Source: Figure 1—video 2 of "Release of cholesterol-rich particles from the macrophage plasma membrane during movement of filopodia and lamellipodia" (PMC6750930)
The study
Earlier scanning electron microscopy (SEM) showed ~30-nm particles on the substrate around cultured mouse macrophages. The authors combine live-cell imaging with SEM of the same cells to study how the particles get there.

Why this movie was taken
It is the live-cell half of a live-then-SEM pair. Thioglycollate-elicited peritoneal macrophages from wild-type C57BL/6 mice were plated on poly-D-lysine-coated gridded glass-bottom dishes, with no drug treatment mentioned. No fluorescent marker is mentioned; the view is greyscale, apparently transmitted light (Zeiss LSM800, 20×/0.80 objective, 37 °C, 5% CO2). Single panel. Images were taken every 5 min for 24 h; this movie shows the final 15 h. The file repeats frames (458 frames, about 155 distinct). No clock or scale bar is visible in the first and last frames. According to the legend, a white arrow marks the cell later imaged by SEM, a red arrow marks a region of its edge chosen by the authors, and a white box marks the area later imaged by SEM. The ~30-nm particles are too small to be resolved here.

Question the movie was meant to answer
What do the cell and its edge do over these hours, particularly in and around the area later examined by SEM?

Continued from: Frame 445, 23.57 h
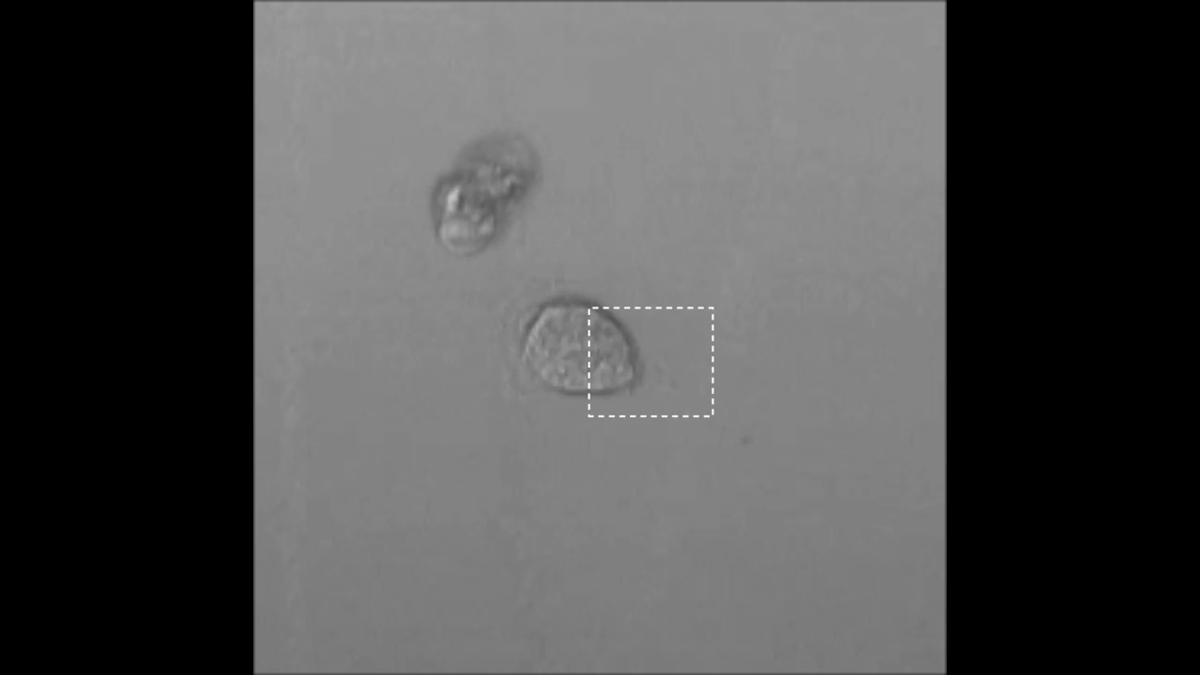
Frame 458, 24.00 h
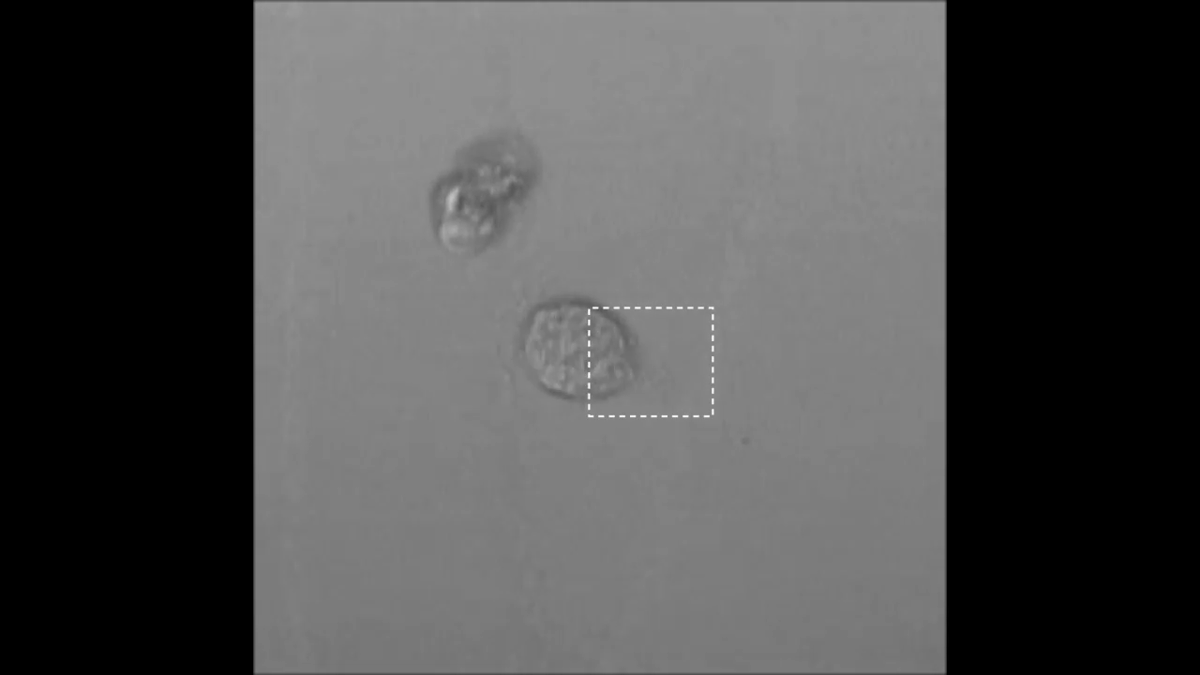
The target macrophage ends the recording still anchored and still rocking, now with its far end relaxed and its body as far toward the neighbour's side as at any earlier time. The corner I described at 23.57 h briefly draws out at 23.64 h, then is lost as the straight side bulges toward open substrate and the dome becomes an oval. The adhesion holding it probably let go, or actomyosin tension eased. The body swings by only about a twentieth of its diameter, toward the far side at 23.70 h, back by 23.87 h, and out again at 23.93 h.

Inside the SEM box, the thick margin turns soft and finely frilled at 23.70 h and again from 23.93 h, probably a low ruffle or thin lamella spreading from it. The wispy lines off the neighbour-facing flank coincide with a fixed substrate mark and do not count as membrane.

Over these 15 hours, thick cytoplasm lay at some time over rather more than half of the box and has finally withdrawn from a strip about a quarter of a cell diameter wide beside its present edge. Particles in that strip could fit membrane left during withdrawal; particles farther out would need unseen thin membrane or settling from the medium. This movie alone cannot decide.

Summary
Macrophages hold the substrate through adhesions while actin assembly pushes thin membrane outward and actomyosin pulls the edge and body back. That is general knowledge; no molecule is labelled here. The target macrophage remodelled its edge for 15 h without sustained migration. Thin lamellar borders recurred on its neighbour-facing flank, standing out in about two-thirds of the frames up to 15.7 h, against about one in seven on the far flank. They were clearest at 11.95 and 22.13 h, when a sheet joined the body and its front lay about a third of a cell diameter out. The thick body rocked by about a tenth of its diameter, often reversing from one 5-min frame to the next; the largest swing, about a fifth of a diameter, came at about 12.1 h. Its far end alternately drew into points and rounded off (19.77–19.96 h, 22.39–22.82 h), probably as adhesions held and then released.

Under the rocking, the body ended about a quarter of its diameter toward the neighbour-facing flank, and most of that displacement came after about 20 h. Another macrophage advanced into view with a clear front lamella at 10.71 h, then left by 12.58 h. Beaded lines on the substrate stay fixed for 15 h and are probably the dish's grid; they are not membrane trails.

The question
The movie answers this partly. The edge is dynamic: the cell repeatedly advances and withdraws thick cytoplasm at the marked shoulder (18.58–19.77 h, 22.52–23.41 h). At 9.00 h the body covered nearly half of the area later boxed; at 24.00 h it covered about a fifth, having vacated a strip about a quarter of a diameter wide. This history is compatible with particles being left there by withdrawing membrane. The outer third of the box never held thick body. Thin sheets are hard to see, so neither contact nor bare substrate is proven there. Deposition, and settling from medium, cannot be tested without the SEM.

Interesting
1. The body rocks while the cell stays anchored. About two-thirds of its successive steps reverse direction, and once slow drift is removed its position in one frame barely predicts the next, so 5-min sampling is too slow to follow the cycle. Ruffles preceded body movement at 17.04–17.37 h, but they also appeared during return swings, so this movie gives only weak support for protrusion leading the body. Nothing here reports myosin or adhesion. Faster interference-reflection or TIRF imaging with actin and paxillin reporters, plus myosin II or Arp2/3 inhibition, would test it.

2. Lamellar borders favour the neighbour-facing flank, and the body drifts that way. Yet the drift points about 45° away from the direct line to the neighbour. This could reflect attraction, lasting internal polarity, the substrate mark on that side or chance. The sheets may not even lie flat: migrating monocytes often tilt theirs off the surface and touch it only with the body and lower edge (PMC4848558). Confidence is low from one cell. Many isolated and paired cells could be tracked, or the neighbour removed.

3. The neighbour stays anchored for 15 h and is two-lobed from the start. Its bright, vacuole-like inclusions gain contrast steadily, nearly doubling by the end. It could be a dying cell, a macrophage digesting a large target, or two cells in contact. The immobility is clear; the identity is open. Nuclear, membrane, lysosomal and viability dyes would distinguish these.

